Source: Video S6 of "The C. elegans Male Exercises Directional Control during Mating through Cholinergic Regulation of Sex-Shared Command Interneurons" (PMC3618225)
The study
The authors use laser cell ablation, optogenetics and mutants to ask how male-specific neurons affect movement during the vulva search, in which a male moves his tail over a hermaphrodite's surface to find the vulva.

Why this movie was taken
It is a no-cofactor control. A 1-day-old virgin transgenic male (him-5; lite-1, reduced blue-light avoidance) carries the light-driven inhibitory pump NpHR-EYFP under the nlp-14 promoter, expressed in the male interneurons PVY and PVX and some other neurons. He was grown without all-trans-retinal, which NpHR needs, so NpHR is non-functional. In this assay, males were placed with sluggish unc-64; lite-1 hermaphrodites and given 500 ms pulses of yellow light (540/25 nm) during scanning. The view is a single greyscale panel showing parts of two worm bodies; neither is labelled. The printed clock runs from about 3.95 to 12.28 s. No scale bar; playback speed not stated.

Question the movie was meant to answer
How does a male without functional NpHR move on his mate around the time of a yellow light pulse?

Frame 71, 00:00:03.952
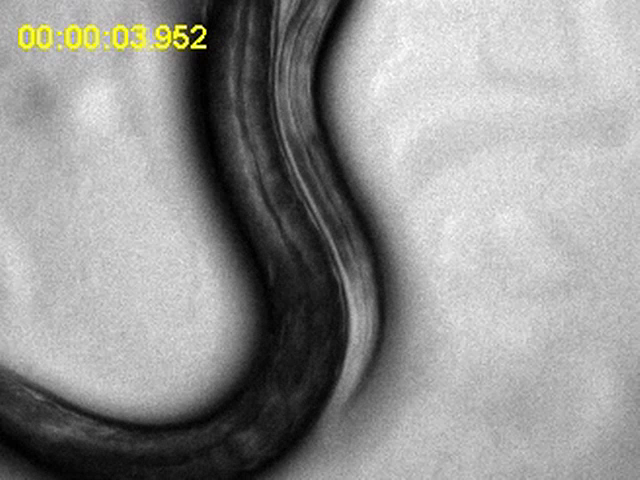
A *C. elegans* male searches for the vulva by pressing the ventral side of his tail to his mate and, in normal scanning, backing along her. His sensory rays report contact and his body-wall muscles drive the movement. Sex-shared command interneurons set its direction: AVA favours backward and AVB forward locomotion. The male connectome places PVY and PVX between tail sensory neurons and this command circuit, so they are candidates for linking mate contact to direction.

With retinal, NpHR would pump chloride inward under yellow light and hyperpolarize PVY, PVX and the other nlp-14-expressing cells. Here the pump lacks its chromophore, so those neurons should keep their normal activity. The control tests whether light, heat or the transgene alone disturbs scanning; lite-1 reduces, but may not abolish, light avoidance.

At this moment the two animals are in close contact. The slimmer, paler body, probably the male, follows the curve of the thicker, darker one, probably the sluggish hermaphrodite, and tapers to a smooth end against her flank. His darker gut region stops two to three body widths short of that tip and no fan or rays show, which suits a head with a clear pharynx better than a tail, but a male tail can also look pale. That alignment fits scanning, but one frame cannot give direction or speed. Nothing here shows whether the pulse has begun.

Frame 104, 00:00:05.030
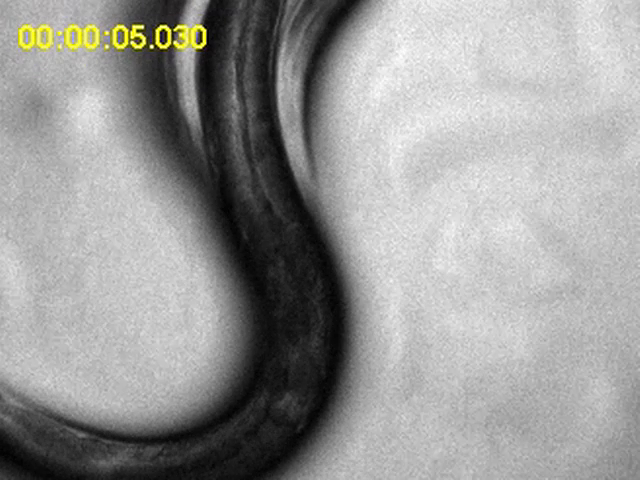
The male is travelling steadily along his mate, and most probably backing, as expected in scanning. His slim tapered end withdraws along her flank for the whole second, while from about 4.5-4.7 s another pale, narrowing end advances along her opposite flank. The two ends suggest one animal folded around her, with the bend beyond the visible area: in the last third of a second each moves past her at roughly three to four male body widths per second. If he is backing, the leading end is his tail and the withdrawing one his head. The ends are not resolved well enough to exclude the reverse orientation.

A tail that has turned around her end and kept contact would let the search continue on her other side. AVA-driven backward locomotion, with PVY and PVX still able to signal, could sustain this, but no neural activity is visible. The hermaphrodite is not quite still: her internal markings creep lengthwise by about half her width against a fixed background, against the direction of his advancing tail. He supplies most of the relative movement, but she adds a little. He shows no stop or reversal, though the pulse timing remains unmarked.

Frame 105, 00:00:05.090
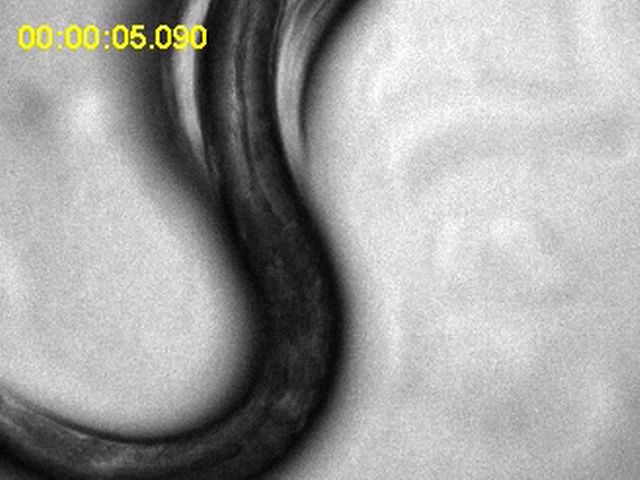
The male keeps travelling along his mate in the same direction, with no pause or reversal over these 60 ms. His tapered, probably head, end draws back a little further along her flank, while the end on her opposite flank, probably his tail, creeps forward. The withdrawal looks larger than the advance, but the advancing end is too blurred to tell whether his body is stretching or bending between them. Her flank bows slightly where he slides past, perhaps pushed by his body, while the rest of her shifts little.

Continued opposite shifts of the two ends support the reading of one male folded around her and backing. Sustained backward drive through AVA and the motor neurons it commands would explain this, though that is inference. The field is now about 5% brighter than a frame earlier, after holding steady for the previous second, which may be the first trace of the stimulus light. If so, this stretch is his moving baseline, too early to show any response.

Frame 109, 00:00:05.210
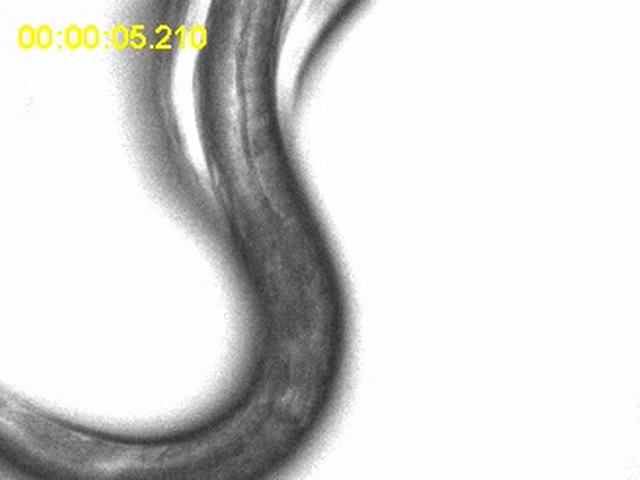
The yellow light pulse has probably just begun, and the male keeps moving through its first 60-120 ms. The whole field brightens abruptly by 5.150 s and further by 5.210 s, as expected if stimulus light reaches the camera; the paler tissue therefore reflects illumination, not physiology. If so, a 500 ms pulse should end near 5.6-5.65 s.

His probable head end keeps withdrawing along his mate's flank in each step, with no halt or reversal. Glare may hide its faint tip, but its darker edge retreats too. On her other flank, the probable tail seems to creep forward, though glare erodes its outline. She stays almost still.

Functional NpHR would start pumping chloride within milliseconds of illumination. Without retinal, PVY and PVX should keep signalling, so continued backing fits undisturbed drive to AVA. However, a behavioural response can lag the light, so this is too early to exclude one.

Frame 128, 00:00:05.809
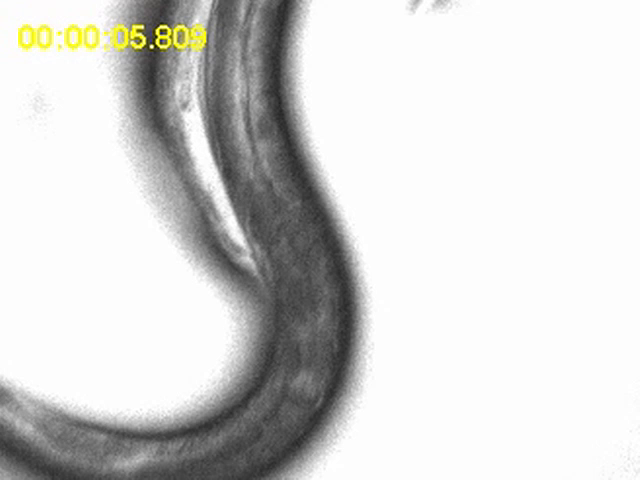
The male keeps backing through the probable light pulse, with no visible stop or reversal, but his tail slows. Until about 5.4 s his probable tail moves past his mate at roughly four male body widths per second; then it drops to between one and two and holds that pace. His probable head end withdraws without slowing and leaves her other flank and the visible area by about 5.5 s, so only the tail now reports direction and body is probably arriving faster than the tail slides.

The tail comes into better focus, arched away from her but with its tip pressed to her cuticle. This suits ventral tail muscles holding sensory rays in contact while body-wall muscles push him backward. Fine pale lines at the tip may be fan or rays. Her bend shifts slightly, perhaps from his pressure.

The slowing begins about 0.2 s into the light. It could be a weak light effect or ordinary stick-and-slip, and refocusing makes its exact start uncertain. It is unlike the study's retinal-fed movie (Video S5), where a male stops outright within about 0.15 s of light and inches forward until it goes off. Without retinal, PVY and PVX should have kept signalling, which fits backward drive through AVA continuing after about 0.6 s of light. The field remains bright at 5.809 s, so my predicted pulse end at 5.6-5.65 s is not supported; the response to light-off cannot yet be judged.

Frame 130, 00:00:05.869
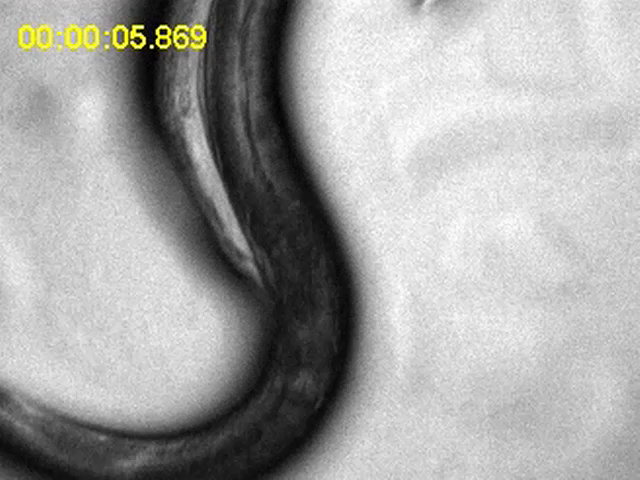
The yellow pulse has probably just ended, and the male's tail holds its contact with his mate across the switch. The whole field dims together between 5.809 and 5.869 s, so the darker tissue reflects lost stimulus light, not a change in either animal. By the printed clock the light lasted about 0.66-0.78 s, longer than the nominal 500 ms; shutter or clock timing may explain the difference.

His tail stays arched, its tip pressed to her cuticle. The tip seems to lie slightly further along her flank, as continued backing would give, but lost glare also sharpens its outline, so the step is uncertain. She stays still.

With retinal, light-off would stop chloride pumping and let PVY and PVX recover, perhaps with rebound firing. Without it, these neurons should have no block to recover from, so no change is expected here. Sixty milliseconds is too short to judge any delayed response, but he got through the pulse without a visible reversal.

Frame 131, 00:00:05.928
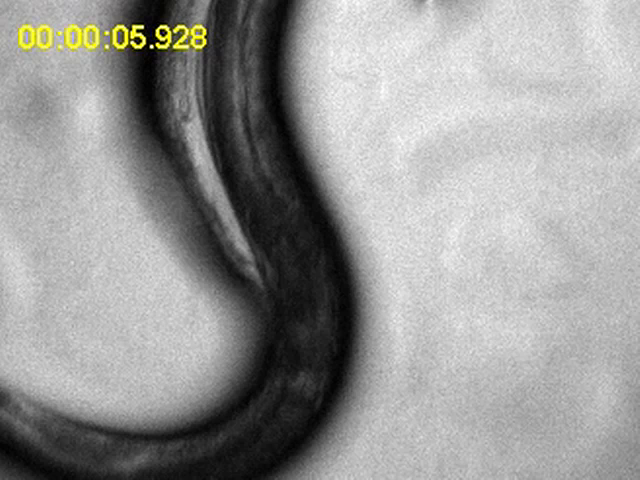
The male probably keeps creeping backward as the last stimulus light goes off, with his tail still held to his mate. His tip and the pale tissue inside his tail shift slightly along her flank together. That favours sliding of the whole tail over a change at its edge alone, but the step is close to frame-to-frame variation. His tail keeps its arch and shows no lift-off, halt or reversal. Her bend changes shape slightly, which could be his pressure or weak movement of her own.

The field dims once more, so light-off was probably not complete at 5.869 s as I had suggested; the two-step fall resembles the two-step onset and may reflect camera timing.

Maintained contact and direction fit tail sensory input still reaching PVY, PVX and AVA, as expected if NpHR without retinal never silenced them. At most about 0.1 s has passed since light-off, so a delayed response remains possible.

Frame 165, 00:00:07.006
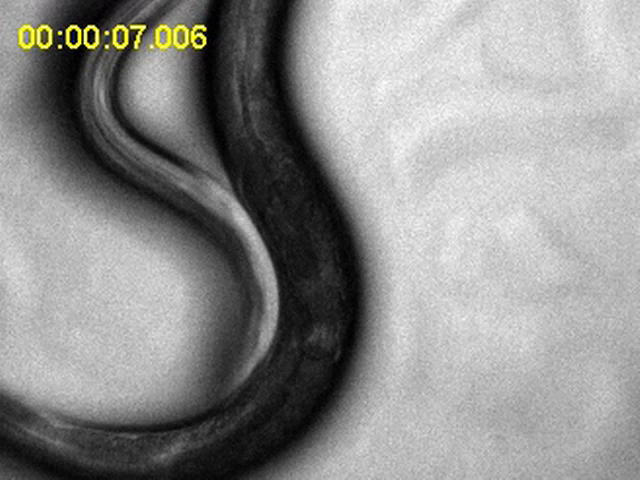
The male goes on advancing along his mate after light-off, first slowly and then fast, still without reversing. Until about 6.6 s his probable tail tip gains only about one male body width on her in 0.6 s, the same slow pace it had in the later part of the light. Nearly half of that comes from her: she creeps lengthwise the opposite way, by almost half her width over the whole interval. From about 6.2 s the body behind his tail bows away from her, opening a widening gap. The tip then slides around the inside of her bend at more than twice the earlier pace, with his posterior fitted to her curve.

Body arriving faster than the tip slides could produce this arch, through friction or compression; an active bend of his body-wall muscles is also possible. Ventral tail muscles probably hold the posterior against her, while AVA-driven backing supplies the thrust.

The slow spell began during the light and outlasted it by about 0.7 s, with no change of pace at light-off. A lingering weak light effect cannot be excluded, but a mechanical lag that filled the arch and then slipped would look the same. Renewed progress more than a second after light-off supports scanning without NpHR-mediated silencing. No fan or spicules are resolved, so the tail identification, and hence backing, remains provisional.

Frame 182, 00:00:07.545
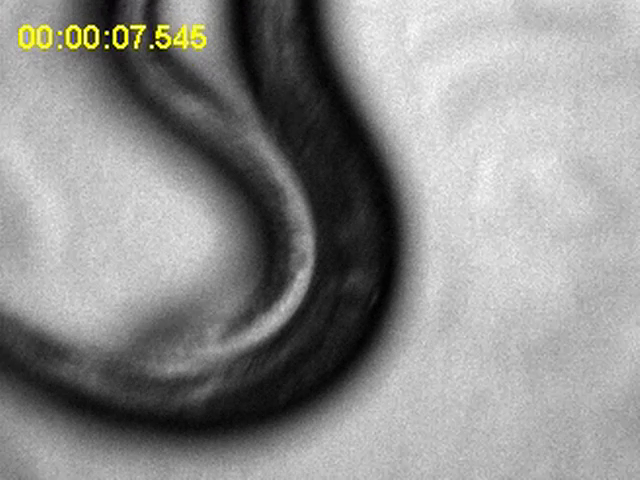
The male keeps sliding along his mate, probably still backing, and carries his tail round her bend onto the next stretch of her flank. His likely tail end advances by more than one of her body widths in about half a second, with no halt or reversal. The late shift of both animals with the background is view movement, not her locomotion; relative to her, he still travels.

His more anterior body enters contact near the same place on her flank and keeps the outward bow behind it. That fits his body sliding along a fairly stable curve rather than simply stretching at its tip. Ventral posterior muscles probably maintain this wrap while AVA-linked backward drive propels him; neither activity is visible. The pale tail margin now overlaps her edge, perhaps ventral tail or fan, but defocus prevents identification.

The sustained slide about 1.6 s after light-off shows that the earlier slow spell was temporary. It does not say whether that spell was ordinary variation or a weak effect of light, but his backing drive is intact, as expected if NpHR without retinal left PVY and PVX unsilenced.

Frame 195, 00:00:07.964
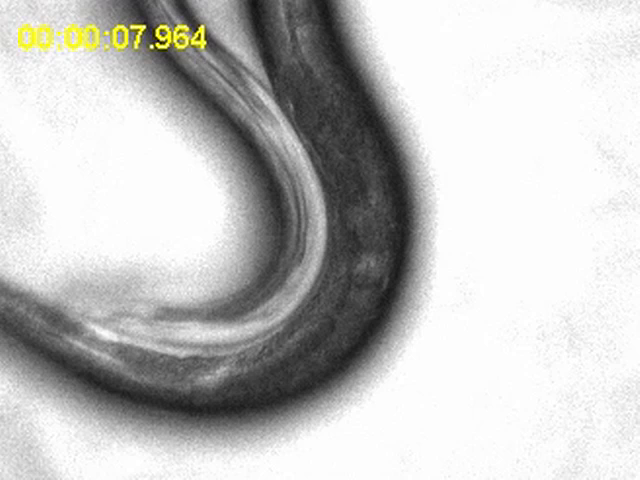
The male is still sliding tail-first along his mate, probably backing, when a second yellow pulse seems to begin. From 7.785 s, better focus shows dark lengthwise lines inside him, perhaps borders of gut and reproductive tract. Their lower end moves toward the tail in each step, while a pale patch in the hermaphrodite's body stays nearly still. His tissue is therefore really travelling past her, at about five male body widths per second. The tip moves further along her flank, but part of its apparent jump coincides with refocusing, so its speed is less certain than his body's.

His posterior stays fitted to her bend, probably through ventral muscle tone with AVA-linked backward drive. The pale strip I suggested might be fan continues far up his body on the side facing her, so it is more likely body tissue or refraction at his edge.

The brightening, faint at 7.905 s and strong at 7.964 s, follows a smooth slide. With at most about 0.1 s of light, this gives a baseline rather than a response; unsilenced PVY and PVX should let backing continue.

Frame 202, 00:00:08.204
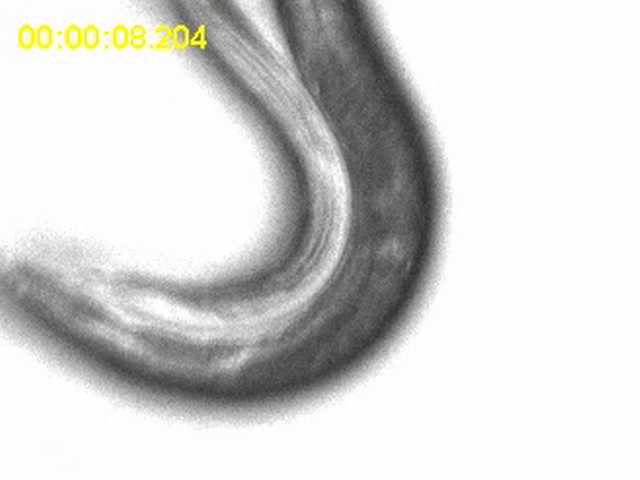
The male keeps sliding tail-first along his mate, probably backing, through the first quarter-second of the second yellow pulse. The dark lengthwise lines and a pale spot inside him both move toward his tail relative to the pale patch in the hermaphrodite. The spot gains roughly one male body width on her, with no slowing or reversal between sharp frames. Both animals also shift together late on, which is view movement rather than her locomotion.

His posterior stays moulded to her bend as new body feeds around it. Steady ventral muscle tone with AVA-linked backward drive would explain this, though neither is visible. His tail end seems to reach further along her flank, but it is too blurred to place.

The field brightens again by 8.024 s and stays bright, supporting a real pulse. Functional NpHR would be hyperpolarizing PVY and PVX by now; continued sliding fits neurons left active without retinal, although a slower response to light remains possible.

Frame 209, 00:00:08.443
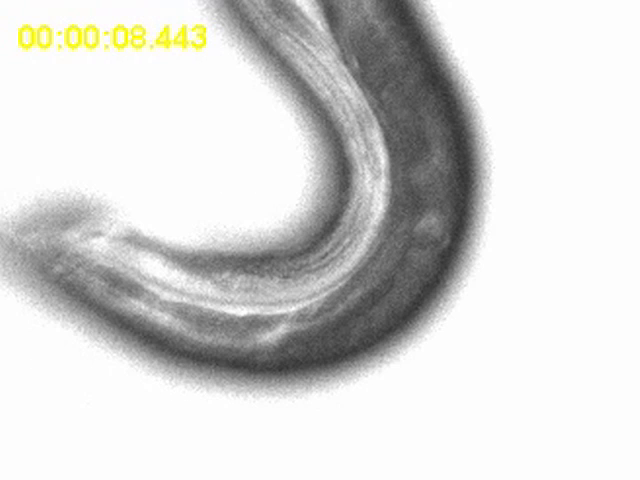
The male keeps sliding tail-first along his mate, still probably backing, until about 8.35-8.4 s, and then slows sharply. Until then the texture of his body runs tailward past her pale patch at about five male body widths per second, gaining about one width by 8.384 s. At the end of the interval it creeps at about one width per second. The shared drift of both animals is view movement, and she hardly slides.

His body still meets her flank at the same place on her, so he is feeding through a fixed curve rather than shifting the whole loop. Ventral tone probably holds that curve while AVA-linked drive propels him. His darker rear edge has reached the stretch where she narrows, but the blurred mass beyond it could be his tail or her body, so his tip cannot be placed.

The field remains bright, and the slowing comes about 0.4 s after this pulse began. That is late for a direct block of PVY and PVX, and arrival near her end offers another explanation; in other recordings, males slow when the tail reaches the end of the hermaphrodite, before they turn (PMC10837012). A weak delayed effect of light is not excluded.

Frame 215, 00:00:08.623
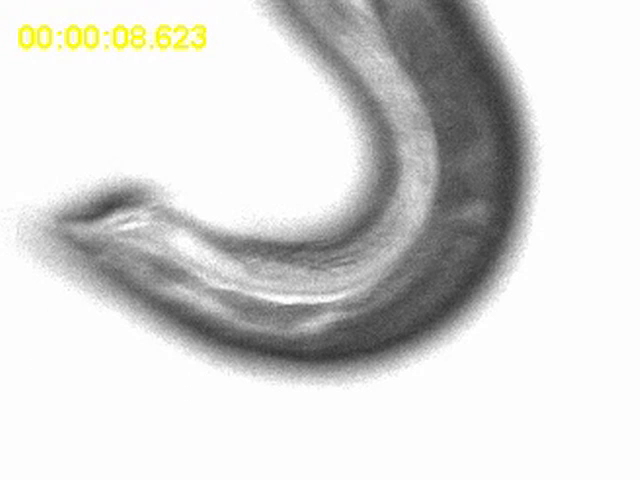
The male creeps backward through his curve late in the second pulse, and his tail end shows little further progress. The markings in his body move tailward past the pale patch in the hermaphrodite at no more than about one male body width per second, much slower than his earlier slide. The pale streaks and dark wedge near his likely tail end come into focus and shift only slightly relative to her tissue. His tail is therefore nearly stalled while a little body still catches up. The large shift of both animals is view movement.

His posterior stays pressed along her flank without lifting off or reversing, as ventral muscle tone would provide. The wedge lies where her body tapers, so he is probably nearing her end, where males normally curl ventrally to turn; no turn is visible. The field shows no clear dimming about 0.65 s into the pulse. Unsilenced PVY and PVX fit the maintained contact and residual creep, but geometry at her end and a partial effect of light cannot be separated here.

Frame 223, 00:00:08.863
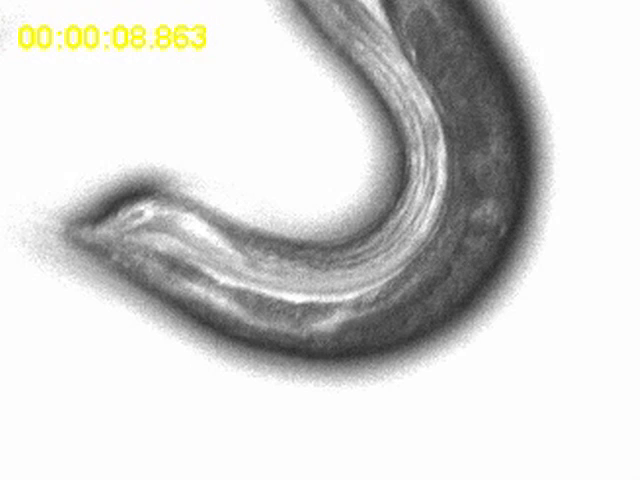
The male holds his posterior tightly to his mate and barely creeps while the second pulse continues. His texture and a faint grey patch inside him shift tailward past her nearly fixed pale patch by only a fraction of his width in these 0.24 s. The structures near his likely tail keep their place against her, and the shared shift is view movement. The light is still on: the tissue stays fully bright to about 8.8 s and is only slightly dimmer at 8.863 s, so the pulse has already lasted about 0.9 s, longer than the first.

He shows neither reversal nor lift-off, so ventral tone probably persists while net backing is slow, perhaps because his tail has reached her tapering end. A weak delayed light effect remains possible, although he slid freely for the first 0.4 s of the pulse.

Sharper focus splits the dark lines I called gut or reproductive borders into fine parallel striations, more likely body-wall muscle or cuticle ridges. Because they run lengthwise, they measure sliding poorly; the patches and texture between them report the slow creep better.

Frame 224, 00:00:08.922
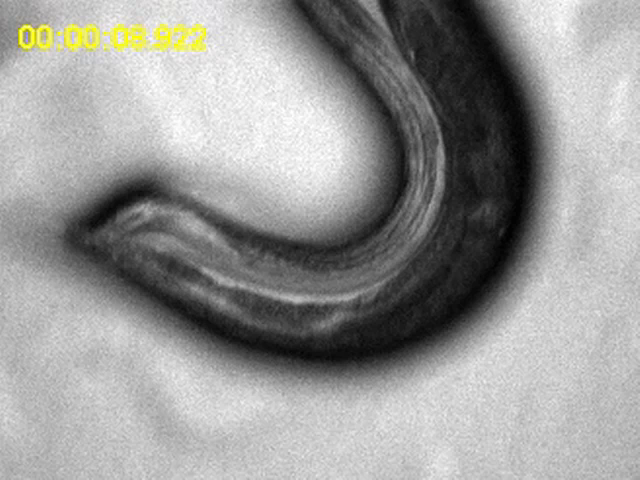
The second pulse is only now ending, and the male keeps his posterior pressed to his mate with no visible slide, lift-off or reversal across the switch. The whole field dims sharply between 8.863 and 8.922 s, so the darker bodies reflect lost stimulus light. By the printed clock this pulse lasted about 0.9-1.0 s, longer than the first, and may still have a second dimming step.

The fine striations along his bend and the pale streaks near his likely tail end keep their places against her tissue, so his near-stall continues from the lit period and was not triggered by light-off. Steady ventral tone probably maintains the grip while backward drive is weak or blocked by geometry at her tapering end. Without retinal, PVY and PVX should have no inhibition to recover from. Because the slowing arose during light, renewed movement or a turn would help separate ordinary mating behaviour from a delayed light effect.

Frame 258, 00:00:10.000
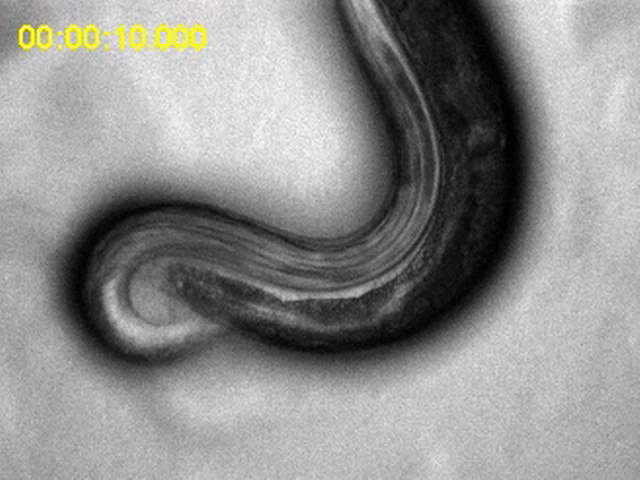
The male has turned: he curls his tail sharply around his mate's tapered end and continues onto her other side, still tail-first. He rounds her end between about 9.0 and 9.46 s. As he does so, the hermaphrodite herself slides lengthwise out of the curl: between about 9.1 and 9.6 s her pale patch and the markings near her end shift together by roughly two-thirds of her width while the view is steady. His tip then gains little along her opposite flank, while more of his body feeds into the loop, which widens. The gap beyond her end therefore comes partly from her withdrawal and partly from his body arriving faster than his tip slides.

Such a tight curl at a mate's end strongly supports this being his tail and the motion backing. In other work, serotonergic CP motor neurons act on male diagonal muscles to help produce the ventral flexion (PMC8374539), with cholinergic drive in parallel (PMC2715377); backward drive probably pushes the body around. Whether she crawls or is pushed cannot be told.

The slowing during the second pulse now looks more like the slowing males normally show on reaching a mate's end before they turn (PMC10837012) than a light effect. The turn starts within about 0.15 s of light-off, so release from a weak light effect cannot be excluded, but his backing program is clearly intact with PVY and PVX presumably unsilenced.

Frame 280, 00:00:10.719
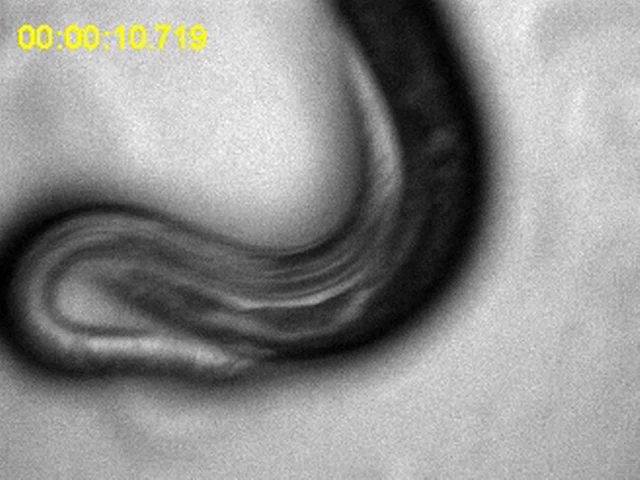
The male keeps backing after the turn and carries his tail along his mate's second side. Until about 10.5 s his body feeds into the loop faster than his tail advances, so the loop bulges further beyond her tapered end. The tail then straightens against her flank, and its tip slides roughly one male body width past its starting place, while the loop grows little. The late shift of both animals is view movement.

This repeats the earlier pattern of arching and then slipping, so body thrust probably stores bend until the tail slides. As the curl relaxes, the ventral flexion used for turning is probably giving way to the weaker tone that holds a scanning tail in contact.

A pale taper at his anterior end now withdraws toward his tail along her first flank. It is probably his head, though part of him may be hidden beneath her, and its movement supports backing.

No new pulse is evident. About 1.8 s after light-off, the completed turn and resumed scanning fit PVY and PVX remaining unsilenced.

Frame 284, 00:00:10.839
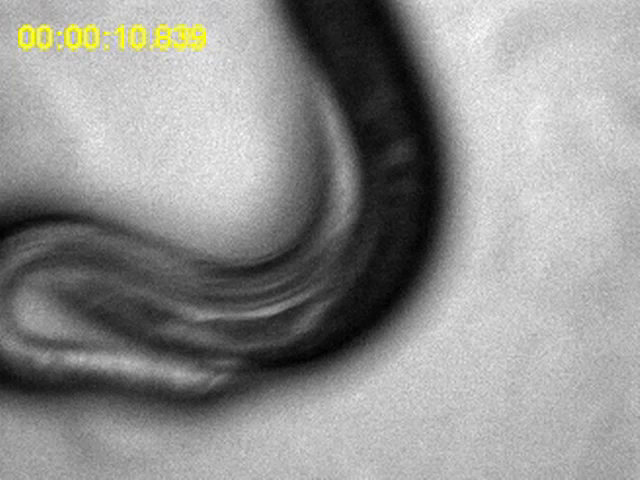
The male's tail makes almost no headway along his mate's second side, while his probable head end still draws back along her first. The pale anterior taper withdraws tailward past her nearly fixed pale patch by less than half his body width. The step repeats in both successive frames, though defocus softens the taper and may exaggerate it. His tail tip keeps its place against her to within frame-to-frame variation, and the large shift of both animals is view movement.

If the taper is really his head, body is again being fed tailward faster than the tail slides, as before his previous slip. The slack would have to go into the loop beyond her end, but that is leaving view, so its growth cannot be confirmed. AVA-linked drive probably continues while ventral tone and friction hold the tail. There is no lift-off, reversal or new brightening, so this brief lag is not tied to light and resembles his earlier stick-and-slip scanning.

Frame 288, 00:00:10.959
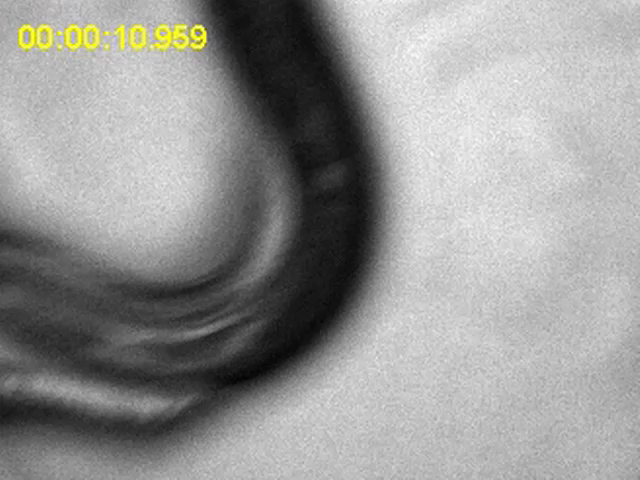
The male's body keeps feeding tailward while his tail stays almost stuck, so the lag from the last note continues. His pale anterior taper, probably his head, withdraws around the inside of his mate's bend by roughly half his body width relative to her pale patch. It retreats in both steps, and because it sharpens again by 10.959 s, defocus is a less likely explanation for the movement. His tail tip gains at most a sliver along her second side, close to frame-to-frame variation. The large shift of both animals is view movement.

AVA-linked backward drive is probably still propelling his anterior body, while ventral tone and friction hold the tail. The difference should widen the loop beyond her end or compress him, but the loop has left view, so neither can be checked. He shows no lift-off or reversal, and no new pulse is evident, so backing about 2 s after light-off remains consistent with unsilenced PVY and PVX.

